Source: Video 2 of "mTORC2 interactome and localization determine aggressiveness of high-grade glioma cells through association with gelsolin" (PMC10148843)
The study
The authors alter mTORC2 activity in cultured human glioblastoma cells (U87MG) with serum, drugs or siRNA, then examine migration, the cytoskeleton and the proteins bound to mTORC2. RICTOR is a core component of mTORC2; serum growth factors can activate the complex.

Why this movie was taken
It is a scratch (wound-healing) assay with four labelled panels side by side. From left to right: cells starved of serum for 24 h; cells after 24 h of RICTOR siRNA with no added serum (FBS); the same siRNA treatment with half the medium replaced by normal medium (DMEM + 10% FBS); and the same with all the medium replaced. The methods describe DIC transmitted-light imaging, with no fluorescent marker; cells in migration assays were pretreated with mitomycin C. The pale vertical band in each panel is the scratch, made about 1000 µm wide. Filming lasted about 18 h over 68 frames; the exact frame interval for this movie is not stated. A small clock is at lower left; no scale bar is legible.

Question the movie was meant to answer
Does supplying serum after RICTOR siRNA treatment affect how cells move into the gap, compared with cells given no serum?

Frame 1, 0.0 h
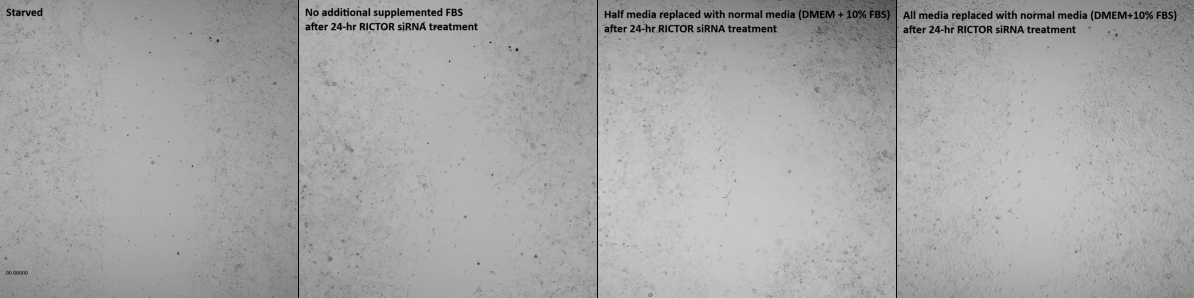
U87MG glioblastoma cells migrate mostly as individuals: each crawls by polymerising actin into a leading protrusion, gripping the substrate through integrin adhesions and pulling up its rear with myosin. Serum growth factors drive this through receptor tyrosine kinases and PI3K, which can activate mTORC2. In other work, mTORC2 phosphorylates AKT and PKC and influences Rac and Rho, linking growth signals to the cytoskeleton. RICTOR siRNA stops new RICTOR being made, but existing protein must decay, so after 24 h knockdown is probably partial; the movie cannot report it. The experiment asks whether returning half or all of the serum-containing medium lets such cells migrate. Mitomycin C blocks division, so gap filling should mainly reflect movement.

At the start, all four cultures have populated margins flanking a largely cell-free gap, and no migration can yet be judged. The margins are ragged and loosely packed, as expected for cells without tight epithelial junctions. The gaps are not equally hard to cross: the fully replaced culture's clear zone is only about half as wide as the starved one and already holds a few spread cells, the no-added-FBS gap is also narrow, and the half-replacement gap is nearly as wide as the starved one. Most isolated round bodies in the serum-free gaps are probably detached cells or debris. In the half-replacement culture, cells thin out gradually toward the gap, and thin, dark streaks along it could be elongated cells or scoring left by the scratch. Each culture must be compared with its own start.

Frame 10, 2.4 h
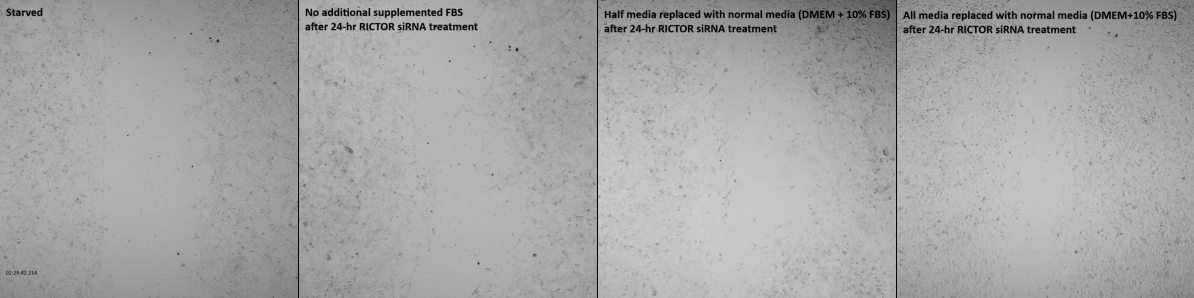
Cells in the fully replaced culture have begun to edge into the gap from both margins, although the gap itself has hardly narrowed. One leading cell creeps roughly 70 µm inward, and the margin behind it shifts inward at an average of about 4 µm per hour. The half-replacement margins drift inward almost as fast, putting a few more faint cells in the sparse strip before the streaks. The serum-free cultures show about half that drift, and their gap edges hold their place.

This slow start is expected. Glioma cells typically crawl at roughly 10-30 µm per hour, and cells that change direction often cover less ground than that, so little of a gap this wide could be filled yet.

In the fully replaced culture, the cells behind the margin also stand out more clearly by the end, many as short, elongated bodies. They may be changing shape and adhesion as serum reactivates growth-factor and Rho-family signalling, but a focus drift would look similar because transmitted-light contrast depends on focus. Inward displacement is better evidence than visibility, and it is still small.

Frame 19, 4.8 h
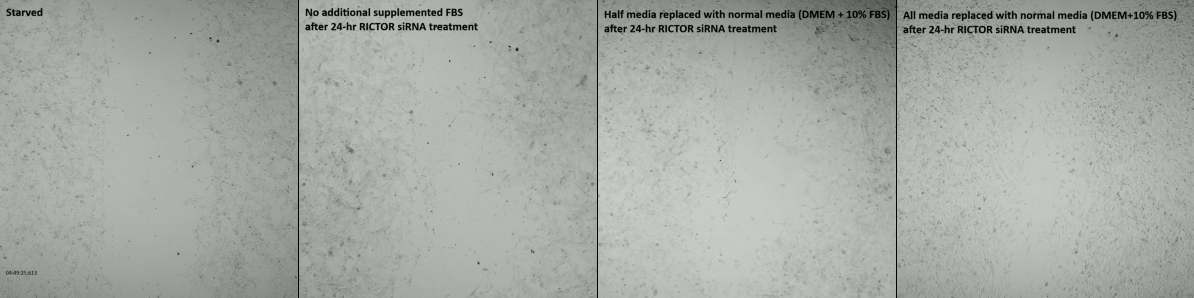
Serum-supplied cells are now moving into the gap, fastest after full replacement. There the cells at both margins drift inward at about 6 µm per hour on average, and scattered elongated cells stand ahead of the old edge, with open substrate between them. Entry is by loosely spaced individuals, as expected for glioma cells that crawl without holding a continuous sheet together. Increased cell visibility could exaggerate the filling, but not produce opposite drift at the two margins.

In the half-replacement culture, movement is slower, about 3 µm per hour. The sparse strip between the main population and the streaks gains faint, flat cells. Behind it, some compact, dark cells fade or appear, probably as flat cells round up and respread when adhesions turn over. The dark, kinked streaks keep the same shapes and places throughout, so they are more likely scratch marks or stuck debris than elongated cells, and they make useful fixed landmarks.

The starved and no-added-FBS cells shift and stretch, but their gaps stay open. By nearly five hours serum is thus associated with faster entry, though the fully replaced culture also had the narrowest gap to begin with.

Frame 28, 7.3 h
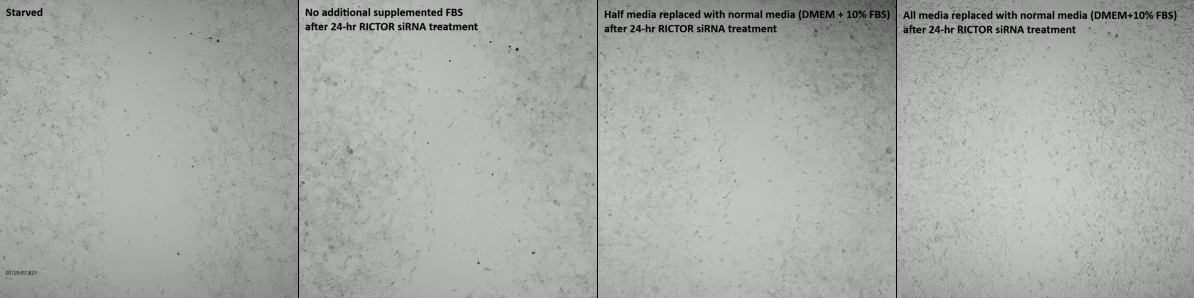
The fully replaced culture is now filling its gap quickly: cells at both margins move inward at about 9 µm per hour on average, the fastest so far, and individuals from the two sides are spread toward the midline, leaving only a thin clear core. Because mitomycin C blocks division, this is best explained by serum-stimulated crawling, with each cell repeatedly extending, gripping and releasing. The cells stay scattered rather than forming a sheet.

The half-replacement culture advances more slowly, at under half that speed. Flat cells now occupy much of the strip up to the fixed streaks, and more enter from the opposite margin. Movement of single cells remains irregular: one isolated cell in the gap goes from elongated to compact by about 5.9 h, drifts slightly back toward the margin, then partly retraces its path. It probably retracts its protrusion, then repolarises. Loss of mTORC2 input to Rac and Rho could weaken persistence, but one cell cannot show that, and sparse cells often wander anyway.

The starved and no-added-FBS gaps remain clearly open. In the starved culture, cells near the margins link end to end into thin strands, so they can stretch and pull on neighbours without entering the gap.

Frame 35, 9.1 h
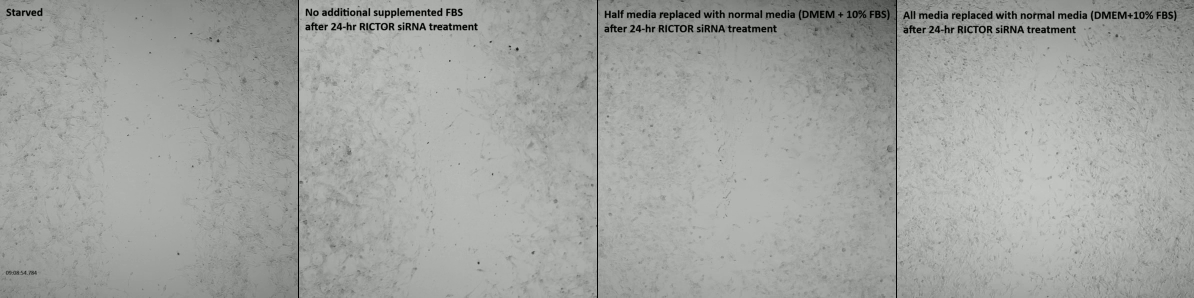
Cells from the two margins of the fully replaced culture have now met across much of the gap: individuals lie along the midline and the last continuous clear core is gone, though density there is still lower than behind the old margins. Inward drift continues at about 6-7 µm per hour. Two fronts of loosely spaced crawling cells have interleaved, so this is dispersed closure.

The half-replacement culture keeps a recognisable gap, but both of its margins continue to drift inward. Ahead of the main population, one compact cell enlarges and elongates by about 7.5 h, then loses contrast by 8.6 h. It is probably respreading: actin-driven protrusions form new adhesions, and the flattened cell becomes nearly invisible in transmitted light, so counting dark bodies would underestimate entry. Beyond the streaks, a small dark body appears at about 7.8 h and then hardly moves. No approach path is visible, so it could be a cell that rounded up in place or a floating cell that settled, and does not demonstrate migration.

The starved and no-added-FBS gaps stay open while their cells draw into strands around small open spaces. The no-added-FBS gap was also narrow at the start, so narrowness alone is unlikely to explain the entry seen with serum.

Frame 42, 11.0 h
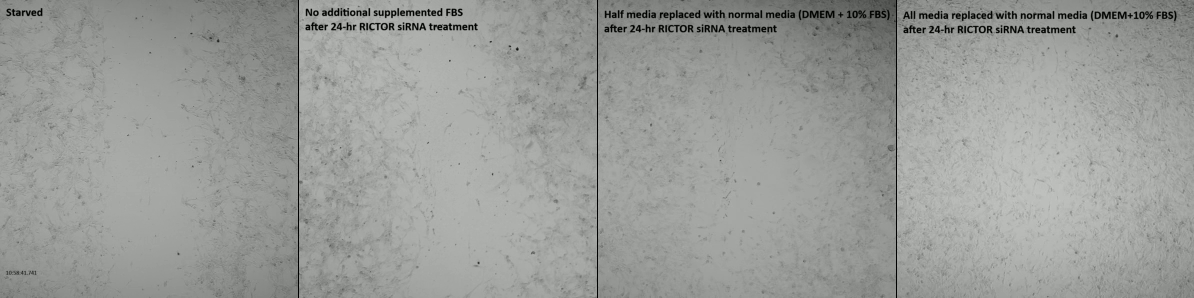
The fully replaced culture goes on adding cells to its former gap, now more slowly: scattered, mostly elongated cells cover the midline, and inward drift falls to about 5 µm per hour. Slowing is expected once cells from both sides meet and no longer face empty substrate, since contact with neighbours redirects protrusion.

In the half-replacement culture, both margins still drift inward at about 4 µm per hour, and a growing number of individuals occupy the gap beyond the fixed streaks. By 10.2 h several compact bodies stand out past the lower streaks, where fainter ones lay at 9.1 h, so some are probably flat cells already there that thickened as they rounded up. Farther in, an elongated cell becomes round between 10.2 and 10.5 h and then stays put, while a dark body beside the streaks, evident by 10.2 h, shrinks and fades by 11.0 h, perhaps as the cell respreads. Rounding probably reflects adhesion loss and cortical myosin contraction. With mitomycin C present, division is an unlikely cause, but stress or death is possible, so these bodies do not by themselves show productive migration.

The starved and no-added-FBS gaps remain open. Behind their edges, cells have joined into branching strands around bare patches.

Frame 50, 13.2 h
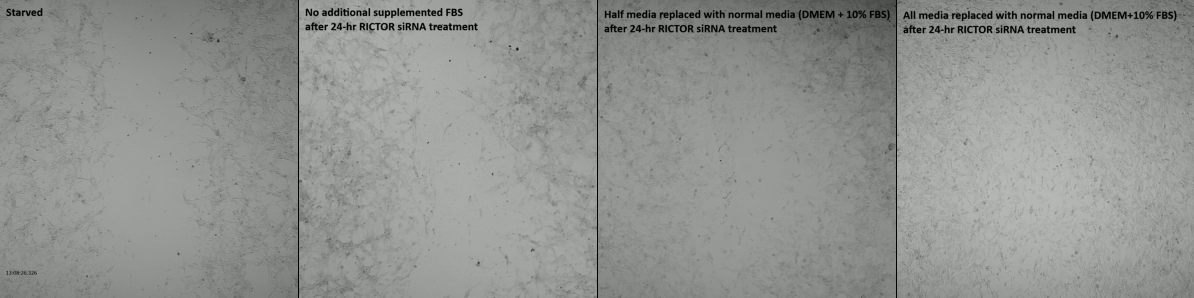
Some of the rounded glioma cells in the half-replacement gap are alive and can spread again. A compact body past the lower streaks stays round until 11.3 h, becomes elongated by 11.8 h, and is a long, thin spindle by 12.9-13.2 h. It probably re-formed integrin adhesions and extended actin-based protrusions from its ends. This weakens the stress-or-death reading for that cell. The round body farther in lengthens briefly at about 11.8 h and then rounds again in place, so it too is responsive.

The new spindle lies roughly along the gap rather than across it, and its centre barely moves. A cell in the strip before the streaks also lengthens along the gap. These two have regained an axis without visibly travelling forward; the scored surface could guide them, or signalling that sustains protrusion may be limiting. They are not the whole population: cells at both margins still drift inward at about 3 µm per hour, so entry continues slowly.

The fully replaced gap, already populated, fills only a little further. The starved and no-added-FBS gaps remain open with almost no inward drift; their cells pull into thicker strands instead.

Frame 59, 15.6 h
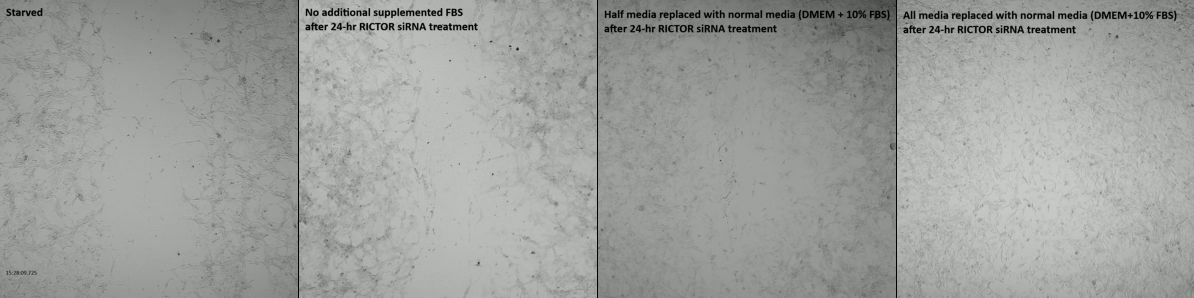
The glioma cells in the half-replacement gap keep cycling between rounded and spread shapes, with little travel by these individuals. An elongated cell ahead of the main population contracts into a compact body by about 14.5 h and is still compact, though fainter, at 15.6 h. Beyond the streaks, a compact cell becomes elongated and points roughly across the gap by 15.0-15.6 h, while its centre moves only a few tens of micrometres. A third, nearer the opposite margin, stays round until about 14.2 h and then lengthens in place, so its loss of contrast is probably respreading rather than detachment. These cells can probably rebuild protrusions and adhesions, but here do not couple them to sustained traction and rear release.

Around them, the population still drifts inward, at only about 2 µm per hour, and scattered cells thicken the gap. The fully replaced culture has cells across the whole former gap, with its old edges hard to find.

The starved and no-added-FBS gaps are open and no longer narrowing. Their cells form branching cords around open spaces, with elongated cells along the gap edges. Lacking serum therefore does not abolish spreading or contraction; what is missing is net movement outward.

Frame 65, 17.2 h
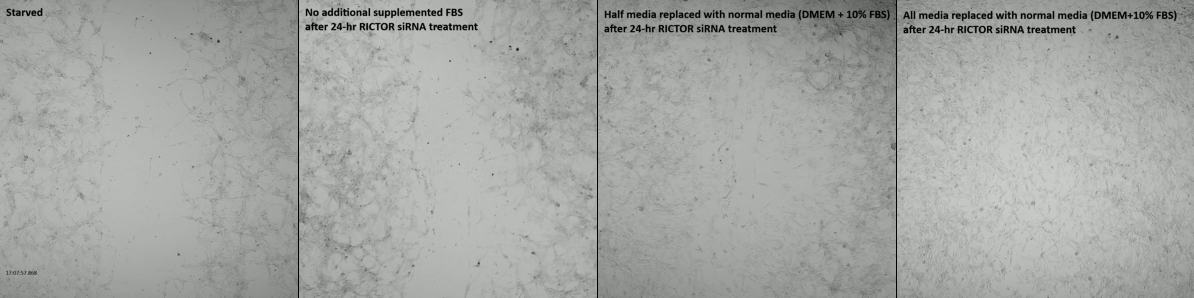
Cells in the populated areas of the serum-replaced cultures are now drawing together around open spaces, as the serum-free cells did earlier. In the half-replacement culture, cells in the dense margin pull into a clearer ring around an open space between 15.9 and 17.2 h. In the fully replaced culture, small bare patches bordered by aligned cells open among cells that had already spread across the gap. They probably link and pull on one another through protrusions and actomyosin tension, so some traction goes into rearranging neighbours. This network-like pulling is therefore not peculiar to cells without serum.

Beside the fixed streaks, a compact cell becomes fully round by about 16.4 h and stays put. Nearer the margin, one round cell fades after 16.1 h while another condenses elsewhere by 17.2 h, so the rounding-spreading cycle continues.

The starved and no-added-FBS cultures still have recognisable open gaps. Both serum-replaced cultures have dispersed cells across theirs, most extensively after full replacement. That fits serum supporting individual entry, perhaps through residual mTORC2 or parallel MAPK and PI3K signalling. Unequal starting gap widths prevent an exact comparison, but the inward movement itself was seen only weakly without serum.

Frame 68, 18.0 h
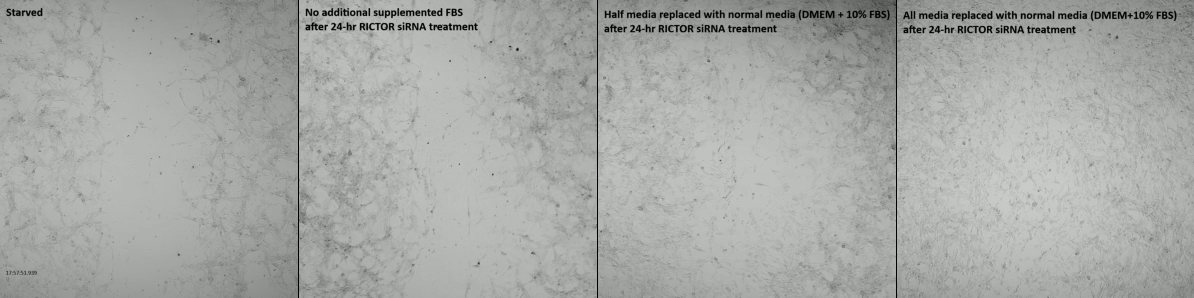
The glioma cells end the movie still cycling through shapes, with little net travel by single cells in this last 50 minutes. In the half-replacement culture, a compact cell past the lower streaks fades by 17.7 h, probably respreading or detaching. Another drifts slightly along the gap before 17.5 h and then stops, while the round cell beside the streaks stays put.

The outcome is clear: the starved and no-added-FBS gaps remain distinct, cells lie scattered across much of the half-replacement gap, and the fully replaced gap has lost its boundary, with the former midline now nearly as textured with cells as the areas behind the old margins. Bare patches there now lie between linked cells rather than marking the scratch. Serum therefore probably supports dispersed, individual entry after RICTOR siRNA, faster with full than half replacement. The no-added-FBS gap, also narrow at the start, argues that proximity of the margins is not enough.

Recovering mTORC2 or parallel growth-factor signalling could explain this. Without a serum-fed control siRNA culture or RICTOR measurement, the movie cannot separate them.

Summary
U87MG glioblastoma cells crawl individually, coupling actin-driven protrusion and integrin adhesion to myosin-driven rear retraction. Serum receptors can stimulate this through PI3K, mTORC2 and parallel pathways. All four cultures began with sparsely occupied gaps of unequal width. After full replacement, cells edged inward from both margins within the first 2.4 h, moved fastest at about 5-7 h (roughly 9 µm per hour averaged over the margins), met across much of the midline by about 9 h, and then slowed; by 15.6-18.0 h the boundary had gone. The half-replacement culture drifted inward more slowly, at about 2-4 µm per hour. Its sparse strip filled up to the fixed streaks by about 7 h and scattered cells accumulated beyond them from about 10 h, without a coherent front. Some of its cells rounded and respread with little travel. Starved and no-added-FBS cells moved inward only slightly at first and hardly at all late on. They drew into branching strands, and both gaps stayed open. Serum probably promotes dispersed entry rather than sheet-like closure, but RICTOR and mTORC2 activity were not visible.

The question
Mostly yes. After RICTOR siRNA, supplying serum was associated with faster, greater entry into the gap, most after full replacement. Comparing 0.0 h with 4.8, 7.3, 9.1 and 18.0 h shows this best: the fully replaced gap fills and the half-replacement gap gains scattered cells, while the no-added-FBS and starved gaps remain. The fully replaced gap was only about half as wide as the starved one at the start, so its complete filling overstates the difference. However, its cells also moved inward faster, and the fairly narrow no-added-FBS gap did not fill. Single fields and changing contrast still limit the size of the effect. In the same study's Supplementary Video 1, untreated U87 cells starting at low density enter an 865 µm gap as individuals and leave it open at 16 h, so density matters too. Without serum-fed control siRNA cells or RICTOR and phospho-AKT measurements, the movie cannot show whether serum restored mTORC2 or bypassed it.

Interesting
First, serum-free cells gather into branching cords around open spaces, visible in the starved culture by about 7 h, in both by 11.0 h and clearest at 15.6-18.0 h. Similar spaces open late in both serum-replaced cultures, so the pattern is not unique to serum lack. Without serum, cell-cell traction may outweigh outward dispersal. I am fairly confident of the pattern, less of its cause; traction microscopy and low-dose myosin inhibition could test it.

Second, some half-replacement cells round, respread and stay put, including one that became a spindle between 11.3 and 13.2 h, while the population around them drifts inward. Protrusion may be poorly coupled to rear release in those cells. In U87vIII cells, RICTOR siRNA lowers filamin A phosphorylation and disorders membrane actin (PMC4489161), one possible route. Confidence is moderate for that cell and low for a RICTOR effect; tracking paxillin, filamin A and F-actin after control or rescued RICTOR siRNA would test it.

Third, entry starts early, peaks at about 5-7 h with full replacement and is graded: full, then half, then none. This could reflect serum dose, but full replacement also removes more siRNA reagent and conditioned medium, and slowing after 9 h may only mean that the two sides had met. Confidence in the ranking is fairly high, in its cause low; vary FBS at constant medium exchange and equal gap width, with timed RICTOR and phospho-AKT blots.

